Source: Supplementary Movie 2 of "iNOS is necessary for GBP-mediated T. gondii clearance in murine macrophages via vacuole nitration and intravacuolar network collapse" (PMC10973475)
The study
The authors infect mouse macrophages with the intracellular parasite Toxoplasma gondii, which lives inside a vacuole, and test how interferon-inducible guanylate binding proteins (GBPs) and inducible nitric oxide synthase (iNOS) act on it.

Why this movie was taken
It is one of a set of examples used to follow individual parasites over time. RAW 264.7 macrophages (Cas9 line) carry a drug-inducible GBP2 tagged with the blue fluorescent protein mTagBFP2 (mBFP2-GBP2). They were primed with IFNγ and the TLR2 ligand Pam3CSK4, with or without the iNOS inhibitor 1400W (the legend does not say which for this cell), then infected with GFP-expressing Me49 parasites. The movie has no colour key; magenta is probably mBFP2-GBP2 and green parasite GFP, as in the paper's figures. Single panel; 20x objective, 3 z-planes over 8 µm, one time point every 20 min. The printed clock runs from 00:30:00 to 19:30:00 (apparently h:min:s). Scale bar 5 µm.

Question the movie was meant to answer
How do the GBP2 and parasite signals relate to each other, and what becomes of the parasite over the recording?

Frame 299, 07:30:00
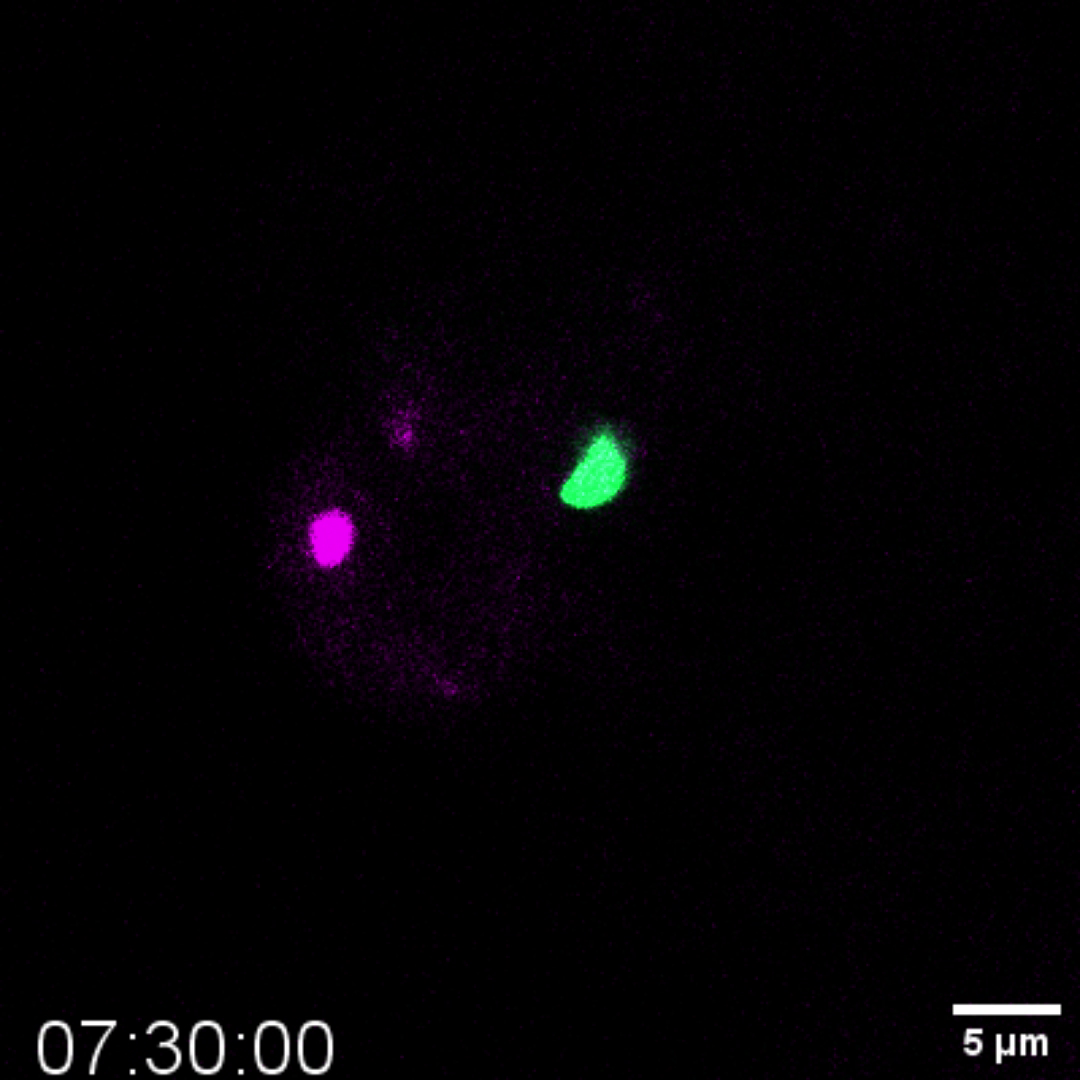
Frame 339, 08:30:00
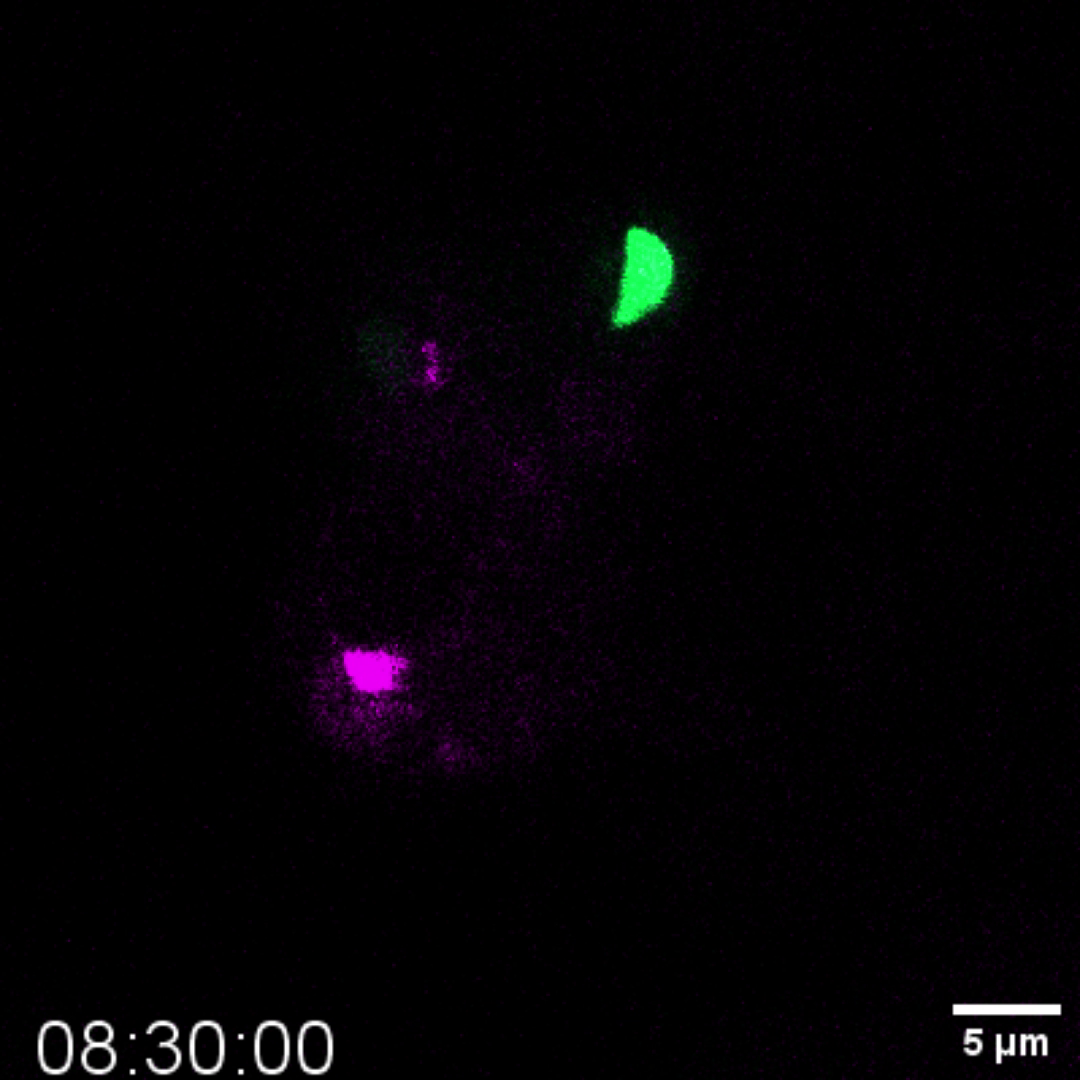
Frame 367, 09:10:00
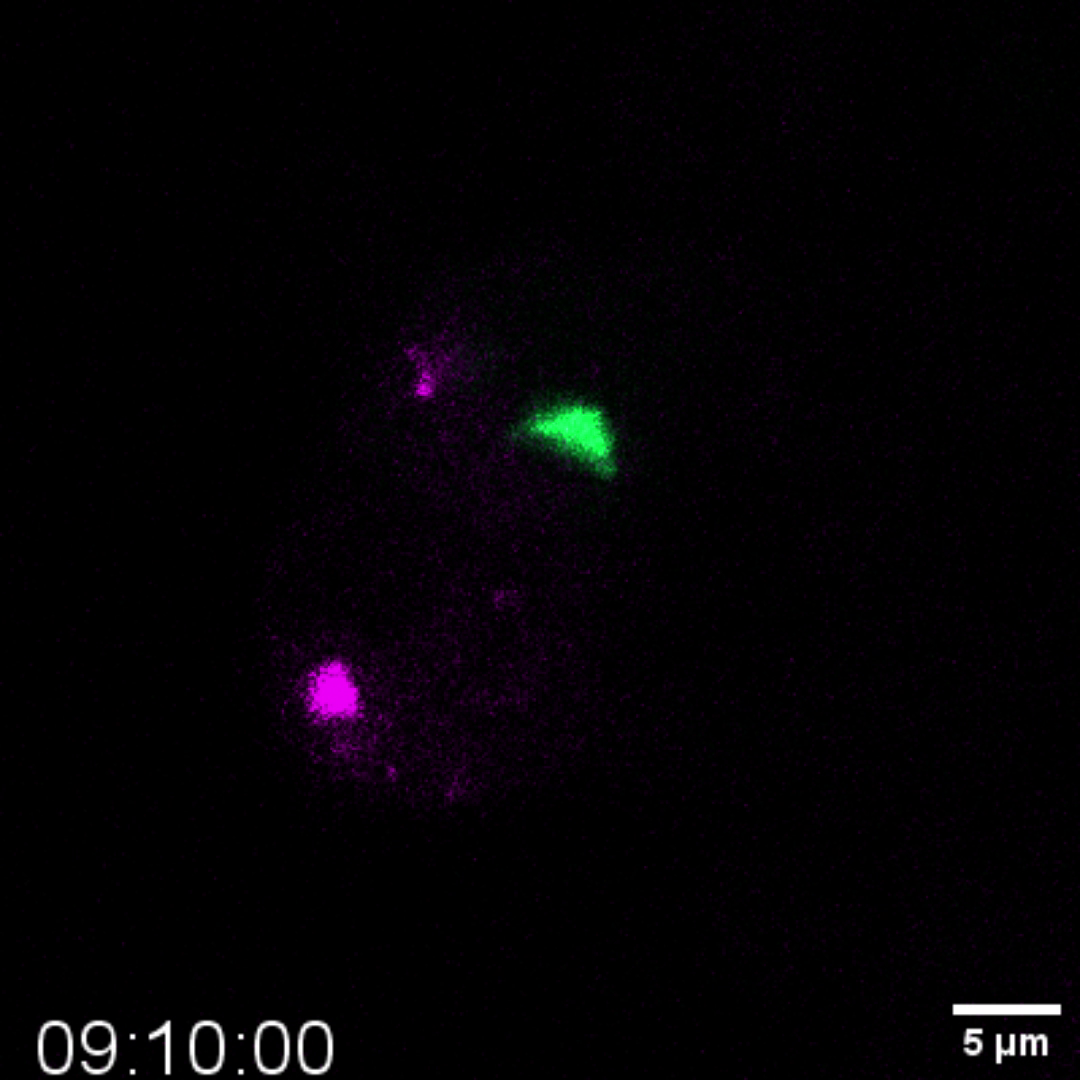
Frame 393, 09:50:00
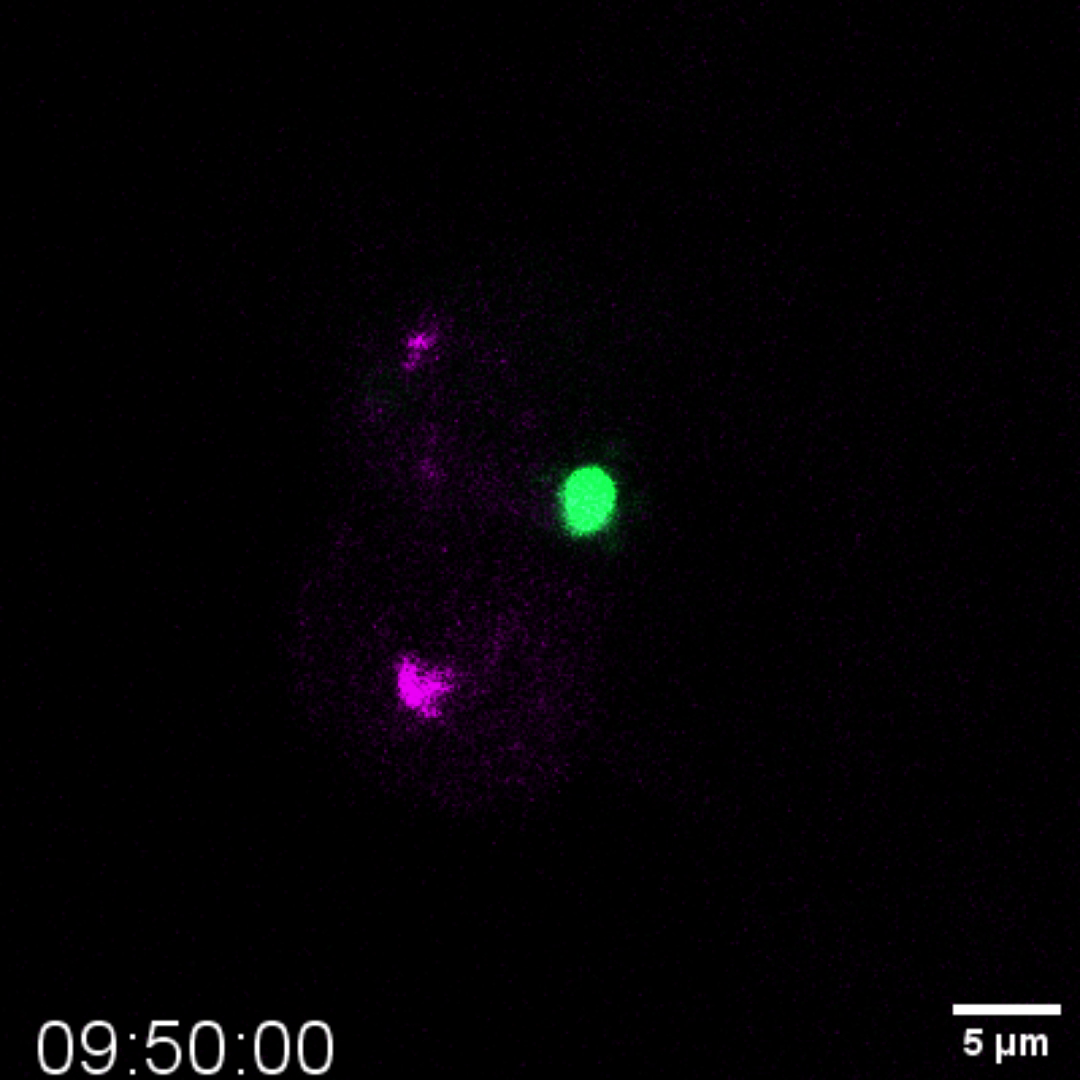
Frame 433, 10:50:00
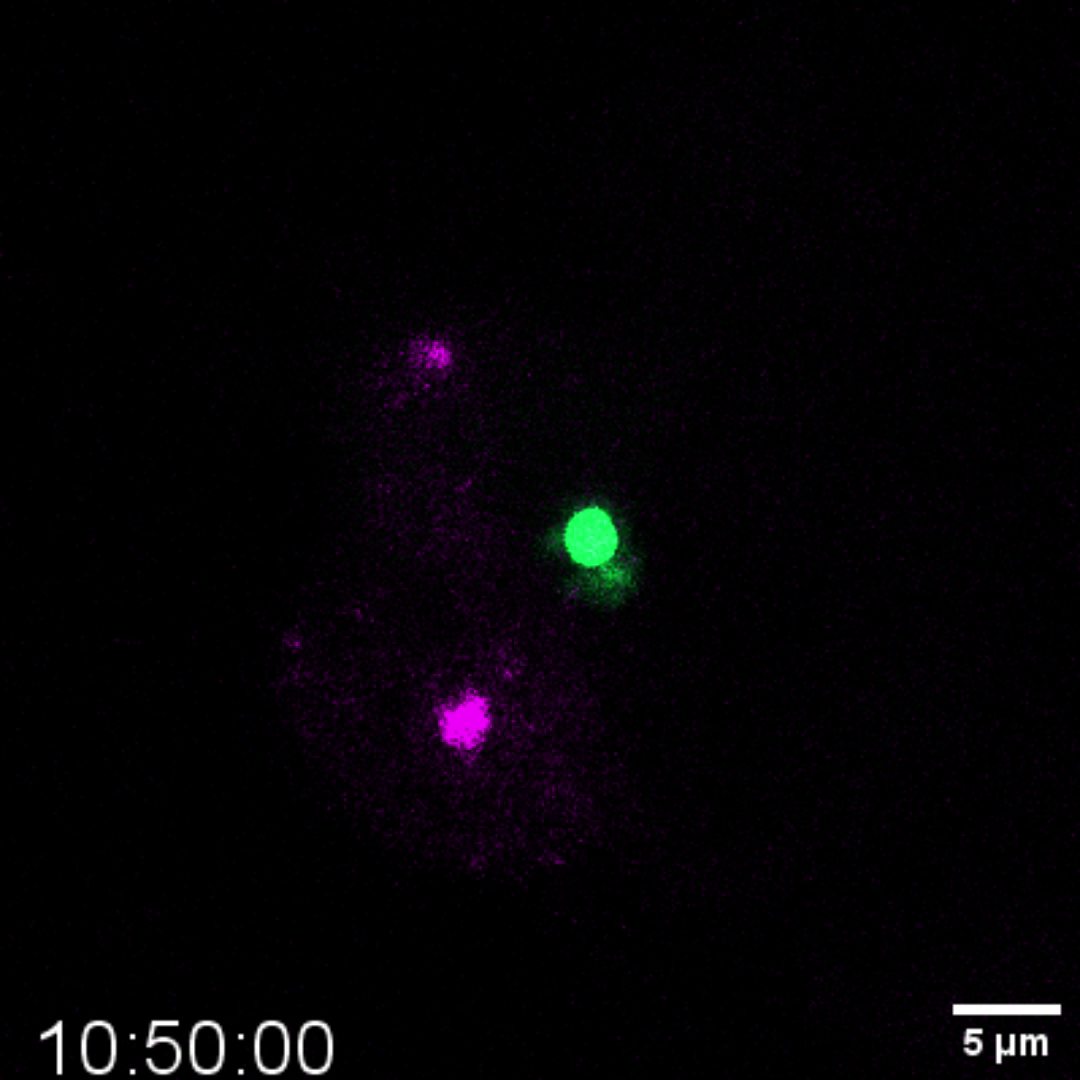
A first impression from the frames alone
Macrophage fills with parasite-type GFP and keeps it for about twelve hours without lysing. Seen: a very weak cell-shaped GFP haze is absent at 07:10, appears at 07:30, peaks by about 09:10 and stays level to 19:30. The adjoining macrophage stays dark. The haze starts just after a nearby parasite's GFP collapsed with GBP2 puncta on it. Known: in fibroblasts, parasite permeabilization is followed within about an hour by host necrosis (PMC2629126). Inference: this macrophage received a dead parasite's cytosol, kept its membrane intact and hardly degraded the GFP, so parasite killing and host death may be uncoupled here. The haze could also serve as a live readout of killing inside one host cell.

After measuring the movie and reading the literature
Parasite-coloured glow fills one macrophage for twelve hours
After a nearby parasite marked by the defence protein GBP2 dimmed, one macrophage filled with a faint, even green glow and kept it for twelve hours, but the movie cannot prove that the glow is the parasite's own protein or that the cell stayed healthy.

What cannot be tested comes first: there is no membrane dye, second parasite marker, uninfected control or raw z-stack. The origin of the glow and the health of the cell are therefore inferences from one cell in one movie.

The glow itself is real. In Supplementary Movie 2 a macrophage that was dark in green for seven hours (0.11-0.17 counts) reaches 0.67 at 07:30 and 1.44 at 08:30, then about 1.9 until 19:30, while the touching macrophage stays at 0.05-0.14. It is not glare: when the last bright parasite leaves, haze is 1.96 before and 1.88 after. The blue-excited channel shows no matching rise, which speaks against broad autofluorescence.

The best candidate source is a GBP2-marked parasite that falls from about 5e5 to 4e4 counts between 05:50 and 06:50, 20-40 minutes before visible haze. The haze total, about 1e5, fits within that loss. Against this, the dim spot fluctuates before it dwindles, the haze builds over about 1.5 hours, and GBP2 puncta in that area lose sharpness exactly at onset (35.8 to 15.1). Focus is an incomplete explanation, because equally blurred frames earlier show no haze and it keeps rising once sharpness recovers.

Other movies give a mixed count. Of three parasite losses followed into the host, two were followed by filling. In Movie 1 a parasite without GBP2 vanishes and a whole macrophage is green twenty minutes later, centred 1.3 µm away, then punctate. The host of the authors' annotated kill in that movie does not fill. So of two GBP2-marked losses, one filled, and twelve-hour retention recurred in none of the three other movies. Bright diffuse cells of unseen origin in Movies 1 and 4 leave debris uptake open. Movie 3, with no kill, has essentially no haze.

Retention of a soluble protein suggests a sealed membrane, but the cell ends rounder with little GBP2 signal. Survival is not shown.

The source paper does not describe released GFP in the passages and figures examined. Its Supplementary Fig. 8b already plots host death in only 2 of 135 tracks, 1 after a kill, so the uncoupling claimed by the first reader is not new. PMC2629126 shows the reverse flow, host protein entering dying parasites before host necrosis. What may remain new is outward filling with long retention, in one cell. As a readout of killing it would miss cases, since the annotated kill gives none.

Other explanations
1. Autofluorescence of a stressed or dying macrophage; about 0.2. FOR: cell ends rounder with less GBP2; another cell here brightens slowly; Movie 1 has slowly greening cells in which green and blue-channel signals both increase (blue 0.5 to 2.9). AGAINST: fast onset, even texture, no matching blue-channel rise here, dark adjoining cell.
2. GFP from another source (debris, a parasite outside the plane, brief entry by the bright parasite); about 0.15. FOR: bright diffuse cells of unseen origin in Movies 1 and 4; crowded parasites. AGAINST: no other loss is seen at onset.
3. Focus change bringing an already hazy cell into view; about 0.1, raised by the sharpness drop at 07:30. AGAINST: similarly low sharpness at 05:30-06:10 (17-18) showed no haze, and haze kept rising after sharpness recovered to 26.7 at 07:50.
4. Host already permeable, or a corpse holding GFP; about 0.05 early, more open late. AGAINST: flat total, changing outline. No dye.
5. Glare or bleed-through; below 0.03: unchanged when the bright parasite leaves.

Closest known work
PMC2629126 (opened), the nearest: in IFNγ-induced fibroblasts, ME49 becomes permeable to host cytosolic EGFP/Cherry about 20 min after vacuole rupture, host necrosis about an hour later; viability loss also in bone-marrow macrophages. Same: dying parasite permeable to soluble fluorescent protein. Different: inward flow and host lysis; here an inferred outward flow with retention. Left as new: at most that outward filling with 12 h retention, in one cell.
PMC4786432 (opened): mGBP2 reaches parasite membrane and cytosol after vacuole disruption; no parasite GFP filling the host in passages read.
PMC6974569 (opened): live imaging of mGBP7 with mCherry ME49; no host filling in passages read.
PMC7390642 (opened): zebrafish macrophage clearance; no such filling in passages read.
PMC10973475 (opened): source paper.
PMC3406079 (abstract only): rhoptry protein injection without productive invasion; a different route.
PMC2118383 could not be opened.

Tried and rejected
Glare: rejected, haze unchanged after the bright parasite leaves. Global gain drift: rejected for green (left background 0.04-0.05, neighbour dark), but red background at right does drift, 1.1 to 2.7. Early haze hits before 07:30 were out-of-focus objects at the frame edge. Focus: tested, not fully excluded. 'Every kill fills its host': rejected; the annotated kill's host goes from 0.09 to at most 0.31 counts, mostly like its surroundings (0.13-0.37), though briefly above them (0.25 against 0.15 at 07:40). My earlier wording that the source spot fades monotonically does not hold. Mass balance of GFP: only order of magnitude. Nuclear versus cytosolic haze: unresolved.

